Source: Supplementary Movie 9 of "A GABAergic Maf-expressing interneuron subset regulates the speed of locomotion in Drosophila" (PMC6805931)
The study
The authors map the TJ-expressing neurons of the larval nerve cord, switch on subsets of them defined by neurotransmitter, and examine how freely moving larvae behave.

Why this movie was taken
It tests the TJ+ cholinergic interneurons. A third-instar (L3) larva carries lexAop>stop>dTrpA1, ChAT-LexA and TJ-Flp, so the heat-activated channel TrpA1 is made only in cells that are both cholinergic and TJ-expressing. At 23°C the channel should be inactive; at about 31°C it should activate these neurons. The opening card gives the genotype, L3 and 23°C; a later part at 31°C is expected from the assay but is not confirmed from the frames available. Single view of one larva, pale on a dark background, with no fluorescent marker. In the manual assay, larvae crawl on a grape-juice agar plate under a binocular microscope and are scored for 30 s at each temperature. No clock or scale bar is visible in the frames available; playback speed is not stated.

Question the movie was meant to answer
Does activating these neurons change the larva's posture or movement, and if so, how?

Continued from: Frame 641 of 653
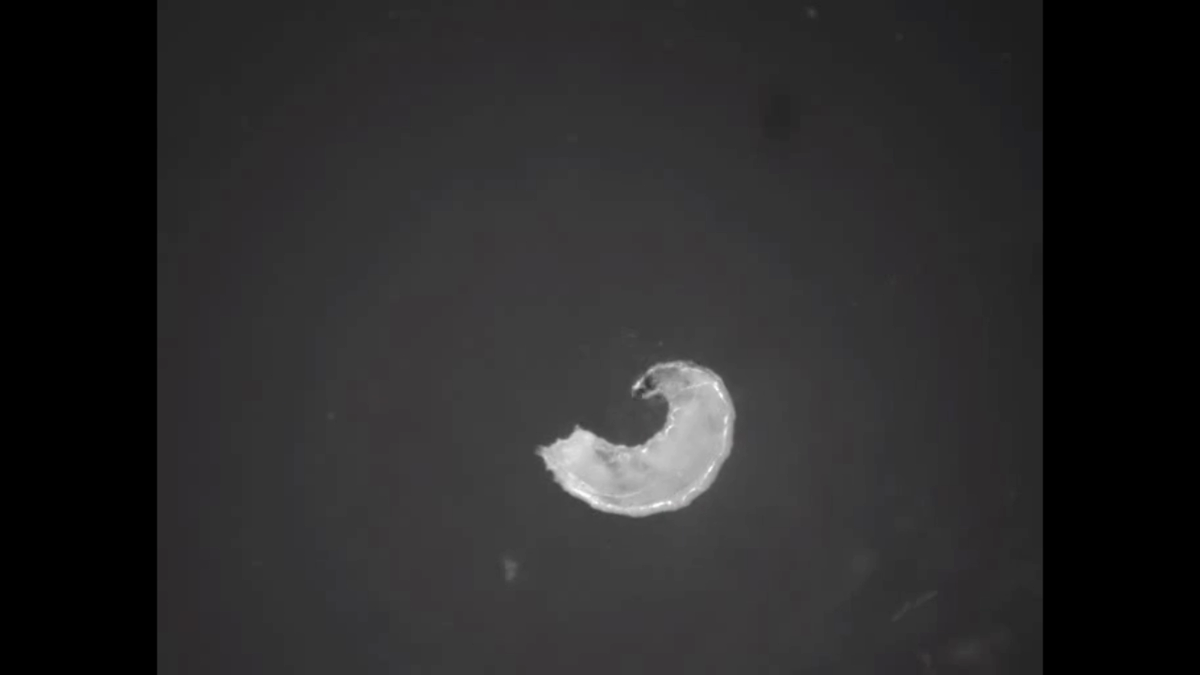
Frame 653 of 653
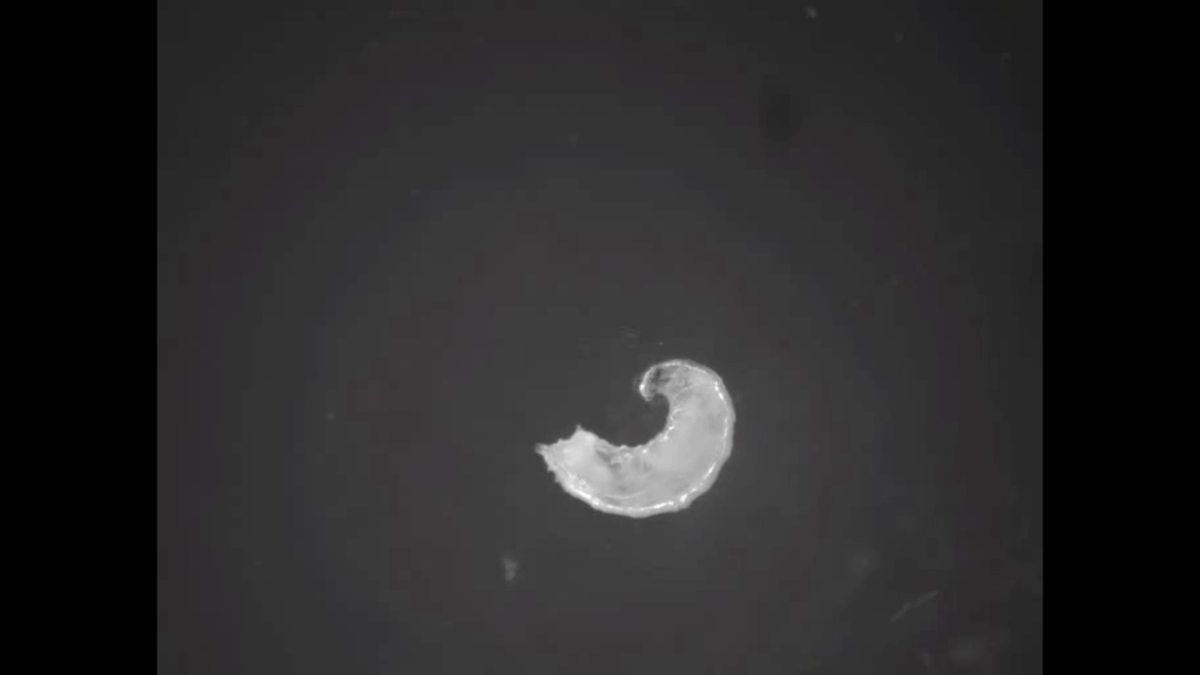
The larva ends the movie still curled and without a stride, but its head motor circuit keeps cycling. The head tip bends inward, reaches out with its dark mouthparts, and repeats this about twice before drawing in to a rounded, tucked end. This continues the head bending and reaching seen since the curl came into view, and is not a start of uncurling.

These cycles are probably alternating extension and retraction of the head and mouth hooks. In other work, circuits in the brain and subesophageal zone drive such movements, and they may partly escape the drive holding the trunk. Meanwhile trunk and tail barely move and the inner wall stays folded, so tonic shortening of the inner-side muscles probably continues.

For this animal, warming goes with a lasting, probably ventral, curl and lost crawling while the head stays mobile. No recovery on cooling or heated control is shown, so attributing this to TrpA1 in TJ+ cholinergic neurons rests on other data.

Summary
The larva crawls when nerve-cord interneurons time motor neurons so that body-wall muscles shorten in sequence; left-right imbalance steers. At 23°C (card at frame 1), with dTrpA1 presumably closed, the larva made repeated forward strides of about a fifth of a body length, with brief holds (frames 73–167). Where a stride's start was visible, tail and viscera usually led while the snout drew in, and head extension came later. It then stopped, swept its head to one side (to frame 193), cast to the other (frame 223), drew its trunk and then its tail into that heading (frames 239–277), and crawled on until its head left view (frame 315). Both sides could therefore bend deeply and release.

The 31°C card appears at frame 323. At frame 395 a larva, not necessarily the same one, was curled into a C along nearly its whole trunk. It stayed curled without a stride through frame 653, loosening only slightly, while its head kept bending and reaching and its tail tip drew in and out every 30–50 frames. Open dTrpA1 probably drives TJ+ cholinergic neurons continuously, holding the inner-side muscles short and preventing propulsive waves.

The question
Yes for posture and movement in the animals shown: at 31°C the larva holds a C-shaped curl, probably ventral, and does not crawl (frames 395–653), whereas at 23°C it crawls and its bends relax (frames 73–315; the deep bend resolves by frame 277). Heat alone is an unlikely cause: in the paper's companion control (Supplementary Movie 14), a larva with TJ-Flp and lexAop>>dTrpA1 but no ChAT-LexA keeps crawling, extended, at 31°C. That is one control animal, and this movie shows no onset of curling, no recovery on cooling and no neural activity. The arrest may not be universal: in the tracked outlines of this genotype (Supplementary Movies 10 and 11), some larvae barely move but others travel, bent, along looping paths. Ventral rather than lateral bending is inferred from the probable trachea near the outer wall; it matches the ventral contraction seen when TrpA1 activates some other sparse interneuron lines (PMC4938655). How the neurons produce the curl, directly on motor neurons or through partners, cannot be seen.

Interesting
First, the curled larva's head and tail tips stay active throughout (frames 395–653), the tail drawing in by up to about 7% of a body length, against roughly 17–20% per baseline stride, while the front half of the trunk hardly shifts. The tail cycles may be wave starts that fail to spread, or terminal circuits may partly escape the forced drive; the movement is clear, the explanation uncertain. Calcium imaging of head, trunk and tail motor neurons during activation, or restricting dTrpA1 to the nerve cord, could test this.

Second, the curl runs through most segments, with one wall folded and the other stretched. Activation may favour one muscle field, probably ventral, over its opposite, rather than exciting all muscles; I am moderately sure. Side-view imaging of labelled muscles, with recordings from motor neurons supplying dorsal and ventral muscles, would show whether opposing muscles are inhibited or merely overpowered.

Third, in parts of baseline strides the dark internal patch travels farther than head or tail (for example frames 273–277 and 289–293). Viscera may slide semi-independently of the body wall, as in the known visceral piston; I am fairly sure of the sliding, less of its role. Labelling gut and cuticle together would measure it, and would show whether gut movement persists during the curl.

